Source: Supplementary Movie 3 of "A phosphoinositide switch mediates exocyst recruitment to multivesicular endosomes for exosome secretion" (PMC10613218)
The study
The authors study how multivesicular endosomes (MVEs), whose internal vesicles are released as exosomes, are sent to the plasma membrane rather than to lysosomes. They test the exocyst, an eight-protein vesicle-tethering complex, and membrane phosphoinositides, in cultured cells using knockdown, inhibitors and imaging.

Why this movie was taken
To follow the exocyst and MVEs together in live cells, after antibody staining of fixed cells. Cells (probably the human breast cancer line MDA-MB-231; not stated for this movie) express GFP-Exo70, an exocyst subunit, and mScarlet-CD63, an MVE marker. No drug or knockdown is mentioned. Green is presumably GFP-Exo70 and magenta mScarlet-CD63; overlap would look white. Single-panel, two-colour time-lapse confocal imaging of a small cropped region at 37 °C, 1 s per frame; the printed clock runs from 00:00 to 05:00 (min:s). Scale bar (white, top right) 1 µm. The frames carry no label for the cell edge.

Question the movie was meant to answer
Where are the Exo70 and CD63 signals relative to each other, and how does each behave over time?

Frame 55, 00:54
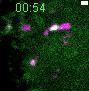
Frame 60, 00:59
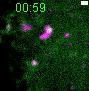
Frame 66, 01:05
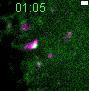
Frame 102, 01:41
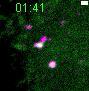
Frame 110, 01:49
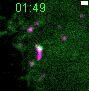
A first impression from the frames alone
A nearly still MVE keeps Exo70 on its inward side, away from the cell edge. At 01:17, 01:25, 01:34 and 01:41 the MVE lies almost in the same place. Its Exo70 stays on the side facing the cell interior, while a CD63-richer tip points toward the edge. The notes blamed most offsets on channel delay, but delay needs movement. A tether for the plasma membrane would be expected on the edge-facing side, so an opposite cap would be unexpected. Inference: Exo70 may occupy a stable domain, mark contact with another organelle, or sit on an attached second vesicle. The shown frames are samples, so brief movements between them remain possible.

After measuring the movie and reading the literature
Exo70 sits unevenly on a waiting endosome
For about 20 seconds one slow endosome carries less of the exocyst protein Exo70 at the end nearer the cell edge, but the pattern lapses and later reverses in the same object, other endosomes show no demonstrable preference, and the paper already shows Exo70 in patches.

The test most needed, multicolour beads, cannot be run, and the attempt to separate a colour shift from a real inward bias came out inconclusive: bias +0.34 px, 95% interval -0.20 to +0.88, 17 tracks.

The exocyst should hold secretory endosomes at the plasma membrane, so Exo70 on the far side of a waiting endosome would be unexpected. In one object, 2.3-3.1 µm inside the edge and slow, this arrangement is there for two blocks of frames. In 78-90 and 94-98 the edge-side end is richer in CD63 relative to Exo70, and the Exo70 centroid lies inward, in 18 of 18 frames under every registration tried. The displacement is only 0.04-0.09 µm after correction. Thresholds, clipping and slow drift do not produce it. The first reader was right that channel delay is not the cause.

It is not a stable, edge-referenced cap. It lapses in frames 91-93, and in 99-107 Exo70 is inward in at most 1 of 9 frames, though another CD63 vesicle crowds the object. In 126-145 the same dot is inward in 1-4 of 20 frames, often while moving. Among 16 other slow tracks, 12 point inward uncorrected but 6-10 after correction, and this object ranks 5th-7th of 17. Because the edge is mostly on the left, any rightward colour shift looks inward. These counts speak against a general rule without excluding a modest bias.

What is seen is an Exo70-rich body and an Exo70-poorer CD63 end. What produces it is untested. Exo70-poor CD63 vesicles accompany and leave the same dot before (frames 58-72) and after (102-112) the window (by eye), so an attached vesicle or tubule is plausible. I never saw the tip detach, and a patch on one membrane fits equally well.

The paper already says exocyst occupies discrete sites on CD63 endosomes, shows one-sided Exo70 in Fig. 4c, and uses stills of this experiment in Fig. 4d. Supplementary Fig. 4c adds a line profile. I found nothing on direction relative to the edge. Other opened papers treat exocyst arrival at the membrane and attached late endosomes by EM. What is left as new is a short history of one object.

Movies 4 and 5 could not test it.

Verdict: uneven Exo70 confirmed in one object and of a kind already reported; a preference for the inward side is not established. Limits: one cell, compressed 8-bit video, sub-pixel offsets, uncertain registration.

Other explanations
1. Exo70 systematically kept on the side away from the edge: about 8%. For: 18 of 18 frames here; 12 of 16 other tracks uncorrected. Against: 6, 7, 8 or 10 of 16 after correction, depending on the reference; bias interval includes zero; this object ranks only 5th-7th most inward of 17; reversal. The edge lies mostly to the left, so a fixed rightward shift and an inward bias are poorly separable.
2. Fixed channel shift alone: about 7%. For: track-median offset excludes zero. Against: tip and inward component remain after correction in 18 of 18 frames.
3. Channel delay alone: about 3%. For: offset-velocity slopes of -0.13 and -0.20 s, weak (r -0.15, -0.26). Against: drift here of about 0.26 px/s predicts <0.1 px.
4. Clipping, thresholds or video compression alone: about 2%. Centroid survives thresholds and clipping; compression not separately tested.
5. Contact with an unlabelled organelle: cannot tell, no marker; would be a cause of the patch in the main explanation.

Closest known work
Nearest: PMC10613218 (source; passages and figures opened). Same: exocyst on discrete sites of CD63 MVEs, one-sided Exo70 in Fig. 4c. Differs: no persistence or edge direction. Left as new: one object's roughly 20 s arrangement, with a lapse and later reversal.
PMC6277416 (Ahmed 2018; passages opened): exocyst subunits including Exo70 arrive at the membrane with Rab11 vesicles; the passages read do not address position around the vesicle.
PMC8186482 (Davis 2021; passages opened): tethered late endosomes and hourglass profiles by EM, mainly in perturbed cells; precedent for attached endosomes, no Exo70.
PMC6028553 (HRS-WASH; abstract only): adjacent endosomal subdomains; other proteins.

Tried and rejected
My own first conclusion, that channel shift explains most of the inward direction: rejected on rechecking. It relied on one registration estimate averaged over 79-104; in the actual blocks the inward component stays positive under all four settings, and the lower-endosome reference slightly raises it (+0.62 against +0.59 px uncorrected). Delay alone, and threshold/clipping alone: rejected. Joint fit to separate shift from inward bias: inconclusive. Control caveat: with the movie-wide shifts removed, the round lower endosome shows an opposite end ratio (1-3 of 15 positive), so those shifts may over-correct it or vary with position. The 17 tracks include short ones and may include repeat visits of one object; many are dim in Exo70. Movie 4 as a repeat: unsuitable.

